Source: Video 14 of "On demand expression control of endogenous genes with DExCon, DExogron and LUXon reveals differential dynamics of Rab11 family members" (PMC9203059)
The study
The authors use CRISPR knock-in to put Rab11 family genes, at their own loci and tagged with fluorescent proteins, under the control of doxycycline (dox), light or auxin, mainly in A2780 human ovarian cancer cells.

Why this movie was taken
It follows the DExogron design over time. The Rab11b locus carries a dox-inducible promoter (TRE3GS), an auxin-inducible degron tag (miniIAA7) and mCherry; IAA is the auxin. Only the mCherry channel (red) is shown, reporting tagged Rab11b. Four panels: top left, DExogron cells pre-induced with dox for 24 h, with 250 ng/ml dox and 100 µg/ml IAA; top right, DExogron cells with dox from time 0, no IAA; bottom right, DExogron cells with neither; bottom left, ordinary mCherry knock-in at Rab11b, untreated, for comparison. Incucyte S3, 20×, one frame every 30 min for 49 h; clock in each panel. Each field is 0.88 × 0.65 mm; fluorescence is labelled autoscaled.

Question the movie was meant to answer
How does mCherry signal in each panel behave over time, and how does it compare with the ordinary knock-in?

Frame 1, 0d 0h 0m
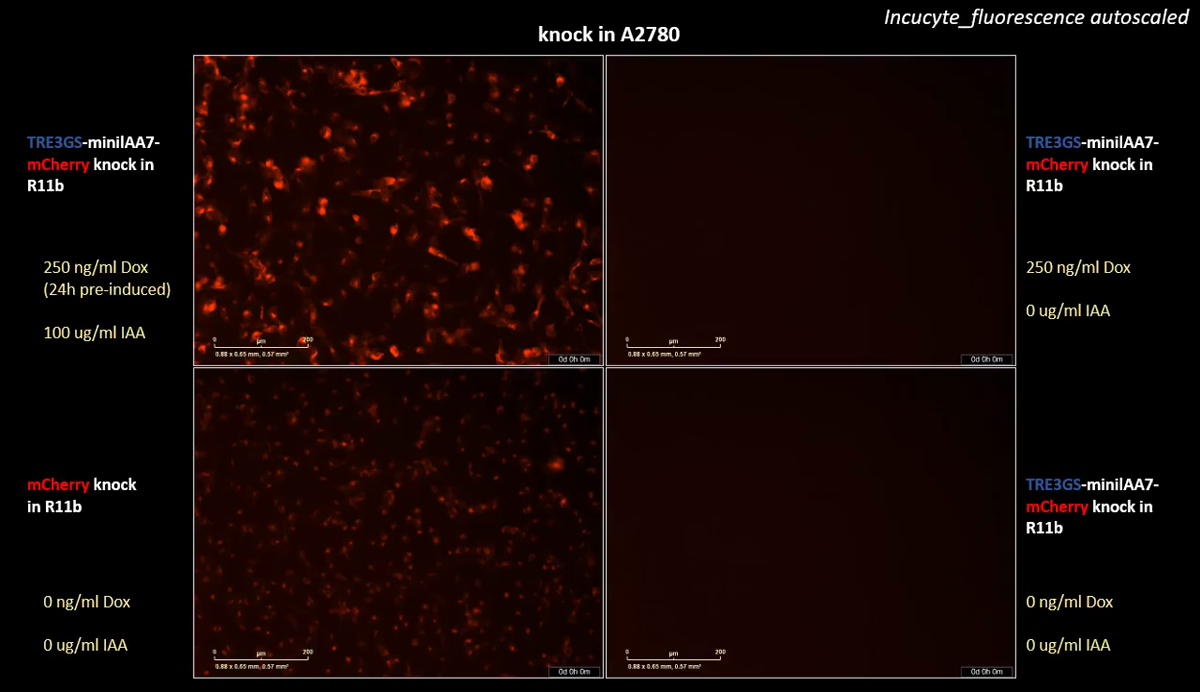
Rab11b is a small GTPase that cycles between GDP- and GTP-bound states and, in other work, helps carry cargo from recycling endosomes back to the plasma membrane. In the DExogron cells its supply has two controls. Dox lets a Tet transactivator switch on TRE3GS at the Rab11b locus, and IAA should bridge the miniIAA7 degron to an auxin-receptor F-box protein (in other mammalian cells, Arabidopsis AFB2; PMC8599953), so that the fusion is ubiquitinated and sent to the proteasome. mCherry therefore reports the balance of synthesis and destruction, with a delay on the way up while new fluorophores mature.

At time zero the pre-induced cells hold a large Rab11b pool, uneven from cell to cell, mostly in compact bodies, some with elongated processes. IAA has evidently not yet cleared it. The ordinary knock-in cells, driven by the native promoter, show dimmer, compact spots about 9 µm across. These could be perinuclear recycling compartments, but also whole small, rounded cells. Dox thus appears to push Rab11b above its native level, though autoscaling makes the size of that difference uncertain.

Both DExogron populations without prior dox show no detectable mCherry, so the uninduced promoter looks tightly off; the cells themselves are invisible in this channel. The test is how fast dox fills one population while IAA empties another despite continued dox.

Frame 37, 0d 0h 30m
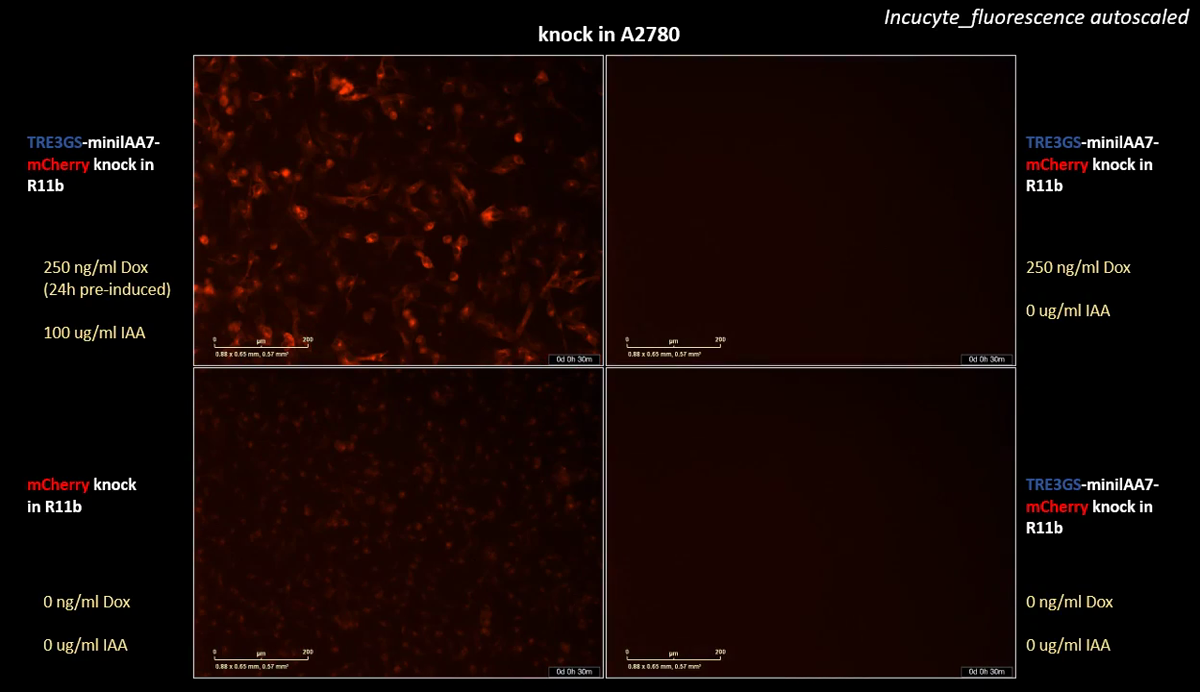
The first half hour shows mainly a change in cell shape or focus, with no loss of Rab11b that can yet be pinned on IAA. The pre-induced cells dim, but the ordinary knock-in cells, which have no degron and received no IAA, dim just as much: total mCherry falls by about a sixth in the first and nearly a quarter in the second. Proteasomal removal may have begun, since 30 minutes is long enough for a degron to act, but it is hidden under this shared fall.

The remaining Rab11b in the pre-induced cells now outlines thinner, more spread bodies and long processes, with darker, probably nuclear, centres in some. Cells flattening after handling would thin the fluorophore in the light path and dim every labelled population together; a focus shift as the plate warms is the main alternative. Rab11b loss need not have reshaped the cells.

Newly dox-treated cells still show no mCherry, as expected while transcription, translation and fluorophore maturation are under way. The untreated DExogron cells also stay dark.

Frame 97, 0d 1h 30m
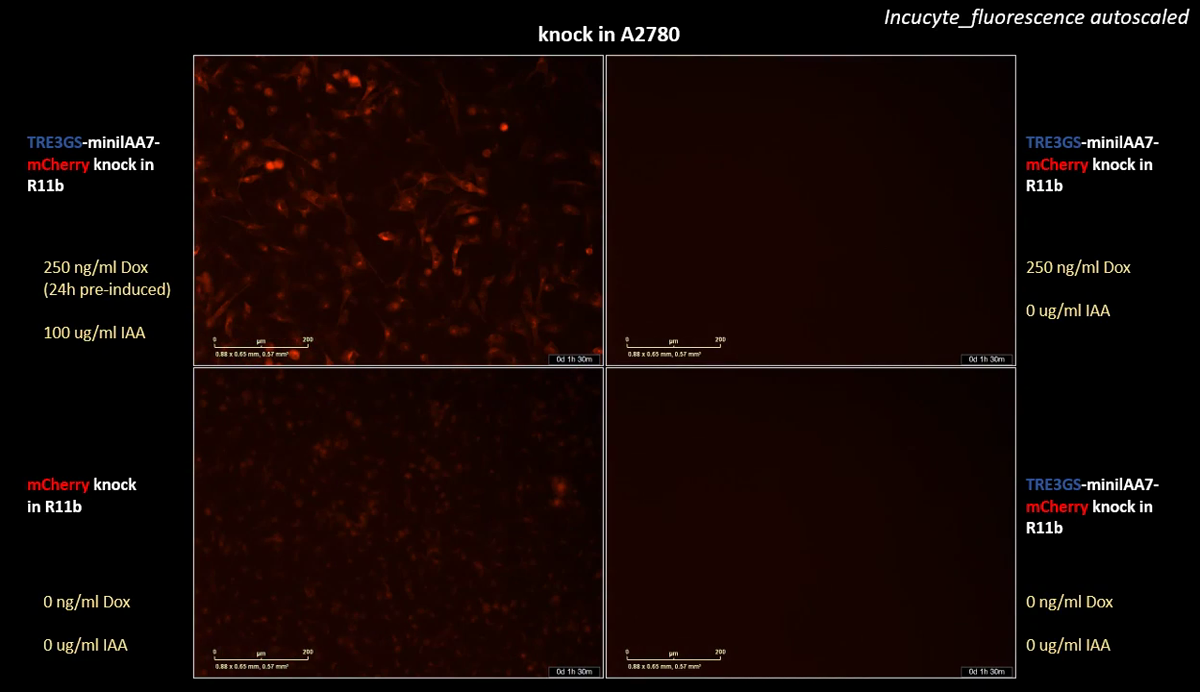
IAA-driven destruction now looks the likelier explanation for the falling Rab11b pool. Over this hour the pre-induced cells dim further, gradually and across most of the field, while the degron-free knock-in cells hold roughly steady. Unlike in the first half hour, the loss is no longer clearly shared. With dox still present, proteasomal removal must be outpacing new synthesis, though autoscaling and the lack of a pre-induced panel without IAA prevent a firm rate.

Clearance is incomplete and uneven. Spread cells and their thin processes are faint, whereas a few compact, rounded cells stay bright, including a touching pair. These may have started with more Rab11b or degrade it more slowly, but a rounded cell also puts more fluorophore in the light path. The pair could be new daughters, although the division itself is not resolved.

Dox-treated cells remain dark at 90 minutes, so any new Rab11b is still too scarce, or its mCherry too immature, to detect. The uninduced cells also stay dark.

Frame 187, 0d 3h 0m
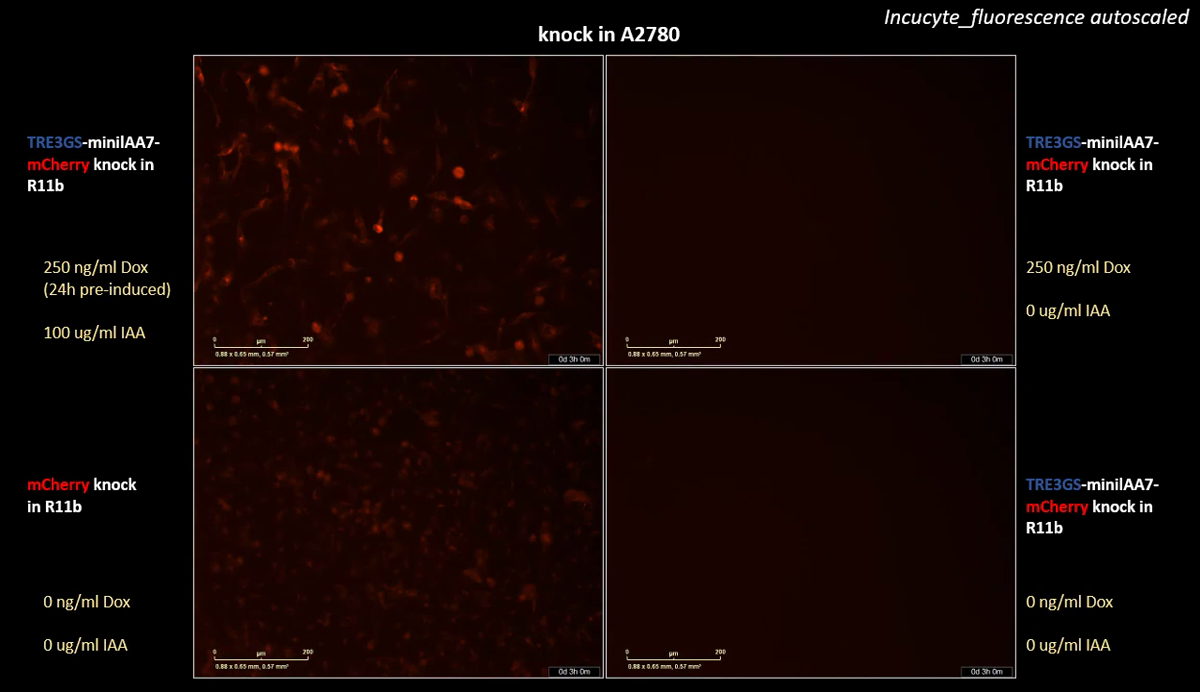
IAA continues to empty the pre-induced cells of Rab11b, but slowly, leaving an increasingly uneven population. Over these 90 minutes, fewer spread cells stand out and many fade close to background, while the degron-free knock-in cells stay dim without a comparable loss. This strengthens the case for degron-driven destruction. The lingering signal probably reflects continued dox-driven synthesis, late maturation of mCherry already made, and cell-to-cell differences in starting Rab11b or in the F-box protein.

The brightest survivors are again mostly compact or rounded, including a large round cell now prominent mid-field. Rounding, perhaps before mitosis, would concentrate the remaining fluorophore in the light path, so brightness alone does not show that these cells resist IAA. Cells also shift and change shape between time points, so depleted cells evidently remain motile, though Rab11b's role in that is untested here.

Three hours of dox still gives no clear mCherry in the newly induced cells, which remain indistinguishable from the uninduced ones. Accumulation is therefore still below detection.

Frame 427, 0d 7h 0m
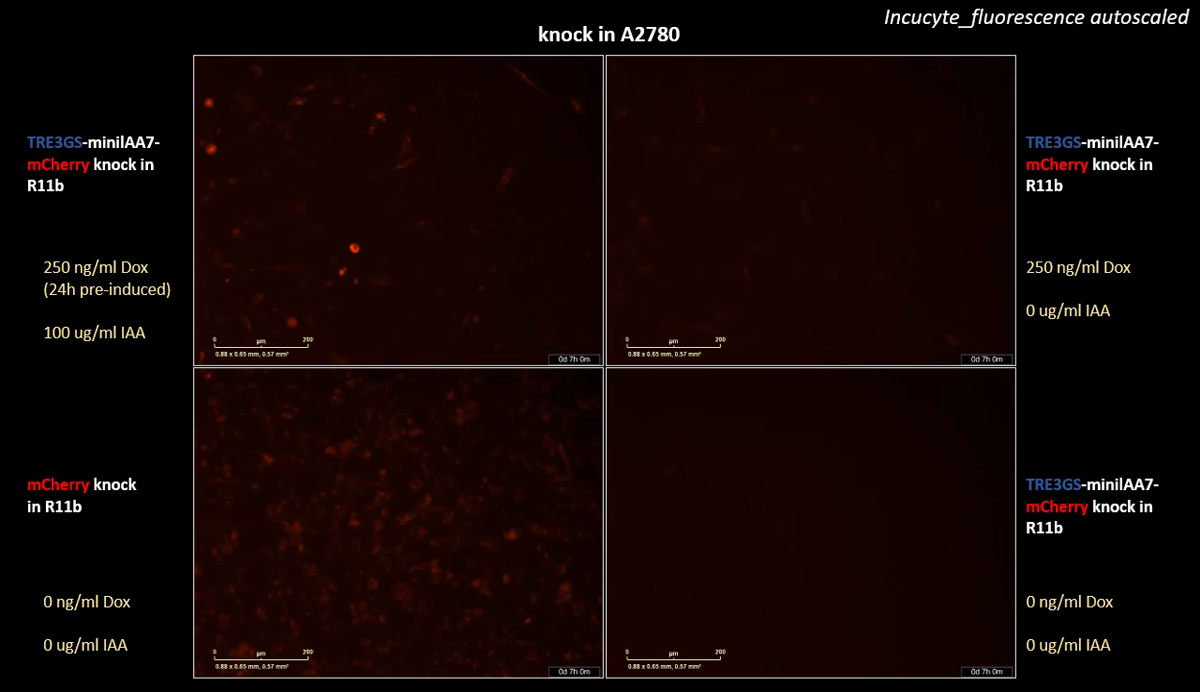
IAA has now cleared most detectable Rab11b from the pre-induced cells, and the opposite arm is just starting to show. Since about 0.5 h their mCherry has fallen with a half-time near 2.5 h, dropping below the native-promoter population at about 4 to 4.5 h, and by 7 h only a few faint outlines of spread cells remain. The degron-free knock-in cells brighten slightly over the same four hours. Selective loss despite continued dox fits degradation outpacing synthesis.

The exceptions are a few rounded cells. One mid-field cell stays bright for the whole interval and is round from about 4.5 h to 7 h, rather long for an ordinary mitosis. It may be arrested or dying, with impaired proteasomal clearance; shape alone cannot decide. My earlier pre-mitotic suggestion therefore looks weaker for such persistent cells.

Newly dox-treated cells become faintly detectable at about 6 h and are clearer by 7 h, as scattered spread shapes still below the knock-in level. Transcription, translation and mCherry maturation probably account for this lag, along with autofluorescence that new Rab11b must exceed. Uninduced cells remain essentially dark.

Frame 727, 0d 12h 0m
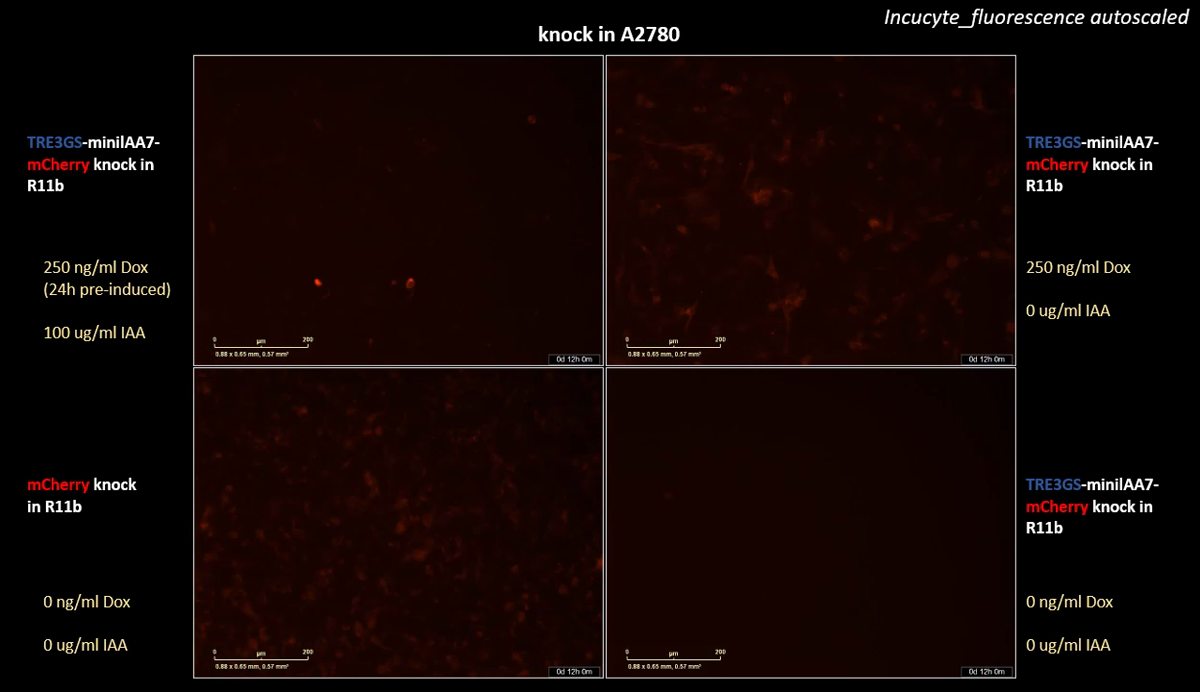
The two DExogron arms have crossed: dox is filling one population with Rab11b while IAA holds the other almost empty despite the same dox. In newly induced cells, mCherry climbs steadily through the whole interval, roughly tripling between 7 and 12 h, and by 12 h many spread cells and their processes are visible. The population now about equals the knock-in on average. The brightest cells exceed typical knock-in cells, while others remain faint, probably reflecting uneven transactivator levels or promoter activity. TRE3GS is evidently producing Rab11b faster than it is lost or diluted by division, with no plateau yet.

The IAA-treated cells lose nearly all remaining mCherry by about 9.5 h and do not recover, so degradation keeps pace with synthesis. Two compact bright bodies persist and move apart. One is apparently the long-rounded mid-field cell: by 8 h it is no longer round, trails a fainter extension and travels well over 100 µm, with mCherry gathered in one part of it. That suggests a living, motile cell instead of an arrested or dying one. Its mCherry may be trapped in lysosomes, where mCherry resists proteolysis, or the cell may degrade the fusion poorly.

The brightest knock-in features dim modestly, perhaps from focus or further spreading, while uninduced cells stay essentially dark, so the rise depends on dox.

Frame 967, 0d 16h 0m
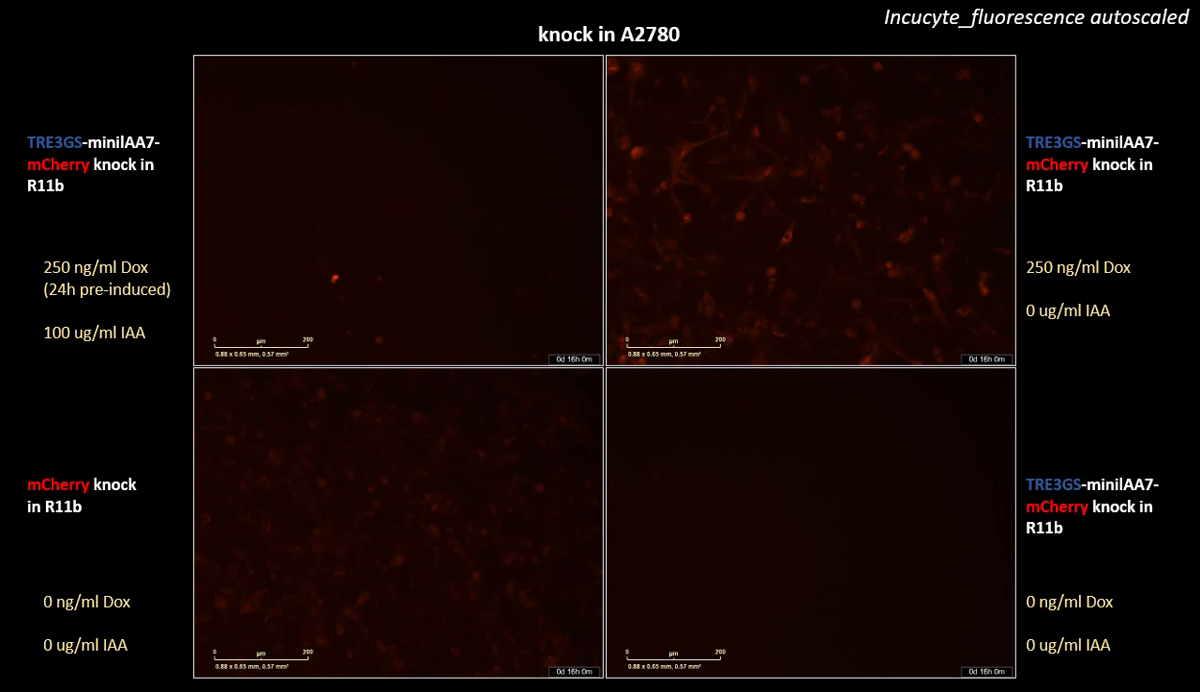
Dox is still driving Rab11b accumulation, with no plateau at 16 h. mCherry rises by about half over these four hours across the newly induced population, and cells that were near background now show up as bodies and long processes. More cells crossing the detection threshold fits uneven transactivator or promoter activity better than a few responders getting brighter. Signal is strongest in cell bodies, in some beside a darker, probably nuclear, area, as expected for Rab11b on perinuclear recycling membranes, though vesicles are not resolved.

In the IAA-treated cells, destruction still matches dox-driven synthesis and no spread cells re-emerge. Of the two persistent bodies, one fades gradually while the other stays bright and drifts. At least one residue is therefore not permanently protected, which weakens stable lysosomal trapping as an explanation for it.

The brightest knock-in features dim further, but the population's total mCherry holds steady, so native Rab11b is probably being spread over flatter or more crowded cells, not lost. The induced population passes the knock-in average near 13 h and now clearly exceeds it. Uninduced cells stay dark.

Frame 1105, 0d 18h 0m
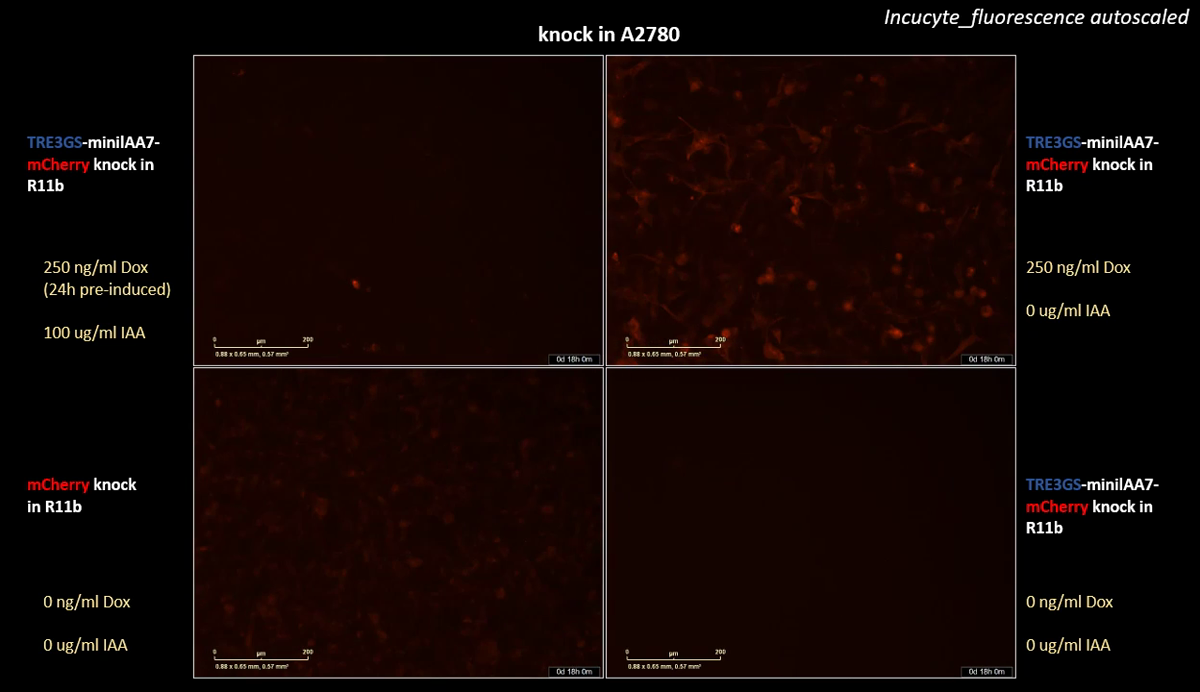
Dox-driven Rab11b is still building up, at about the same pace as before. Across the newly induced population mCherry rises by roughly a fifth in these two hours, as more spread bodies and long, branched processes stand out, so synthesis still exceeds loss with no sign of slowing. Cells reshape within 30 minutes, so the Rab11b-rich cells remain motile.

Several rounded, touching pairs with similar mCherry appear at about 17 to 17.5 h, and at least one looks less rounded by 18 h. They are probably new daughters sharing the parent's Rab11b, though no cleavage is resolved and neighbours could simply have met. If so, synthesis must also offset dilution by division.

With IAA, spread cells stay depleted. The one bright residue moves steadily, by roughly 40–50 µm, and lengthens by 18 h. That favours a motile cell, or debris carried by an undetected one, over a stationary dead cell.

Knock-in cells stay dim without a fall in their total mCherry; uninduced cells stay dark.

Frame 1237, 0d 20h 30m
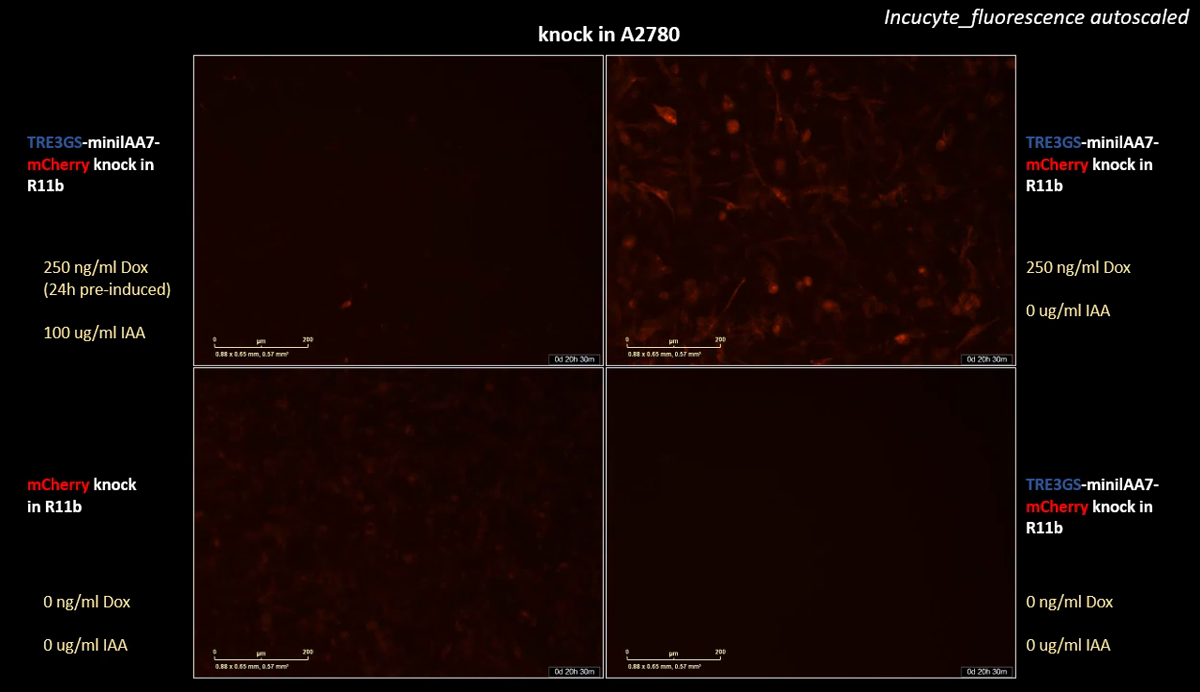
Dox-driven Rab11b is still accumulating at nearly its earlier rate. Across the newly induced population mCherry rises by about another fifth in these 2.5 hours, and cells still differ widely, so synthesis continues to exceed degradation and dilution by division; no balance has been reached.

Single cells vary more than the average, largely through shape. One Rab11b-rich cell withdraws its branches by about 19 h, stretches into a spindle roughly 100 µm long, then shortens into a compact, brighter body by 20.5 h. Gathering the same Rab11b into a thicker body could explain much of that brightening. This resembles a migrating cell changing polarity or rounding toward mitosis; no division is seen.

With IAA, depletion holds, and the last bright residue fades as it shifts and lengthens. Like the earlier one, it therefore seems slowly cleared rather than permanently protected, although thinning or defocus would also dim it. Knock-in cells remain dim and uninduced cells dark.

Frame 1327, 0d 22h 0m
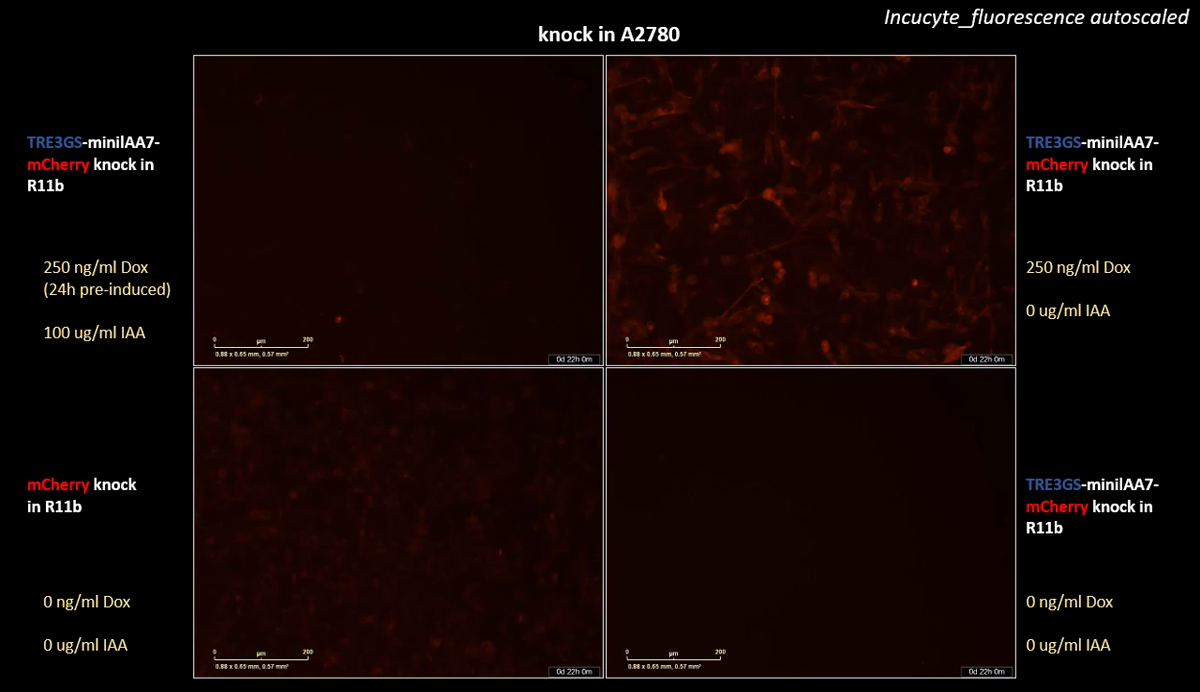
Dox-treated cells keep gaining Rab11b: mCherry rises by nearly a tenth across the population in these 90 minutes, with the knock-in level unchanged, so synthesis still outruns loss. On top of this, Rab11b is redistributed within moving cells. The compact cell I followed earlier stays bright until about 21 h, then gives way to fainter, spread material by 21.5 h. It probably flattened again, so its earlier brightening likely reflected shape, and mitosis remains unproven. A neighbouring round cell holds its shape through 21.5 h, then becomes irregular by 22 h; this could be mitotic exit, but no daughters are resolved. Rab11b also marks long, changing processes, one apparently near 200 µm, possibly formed by more than one cell.

With IAA, spread cells remain depleted. The last bright residue moves on and becomes compact again instead of vanishing, so thinning probably contributed to its earlier fade and its clearance is less certain than I suggested. Knock-in cells stay dim, and uninduced cells stay dark.

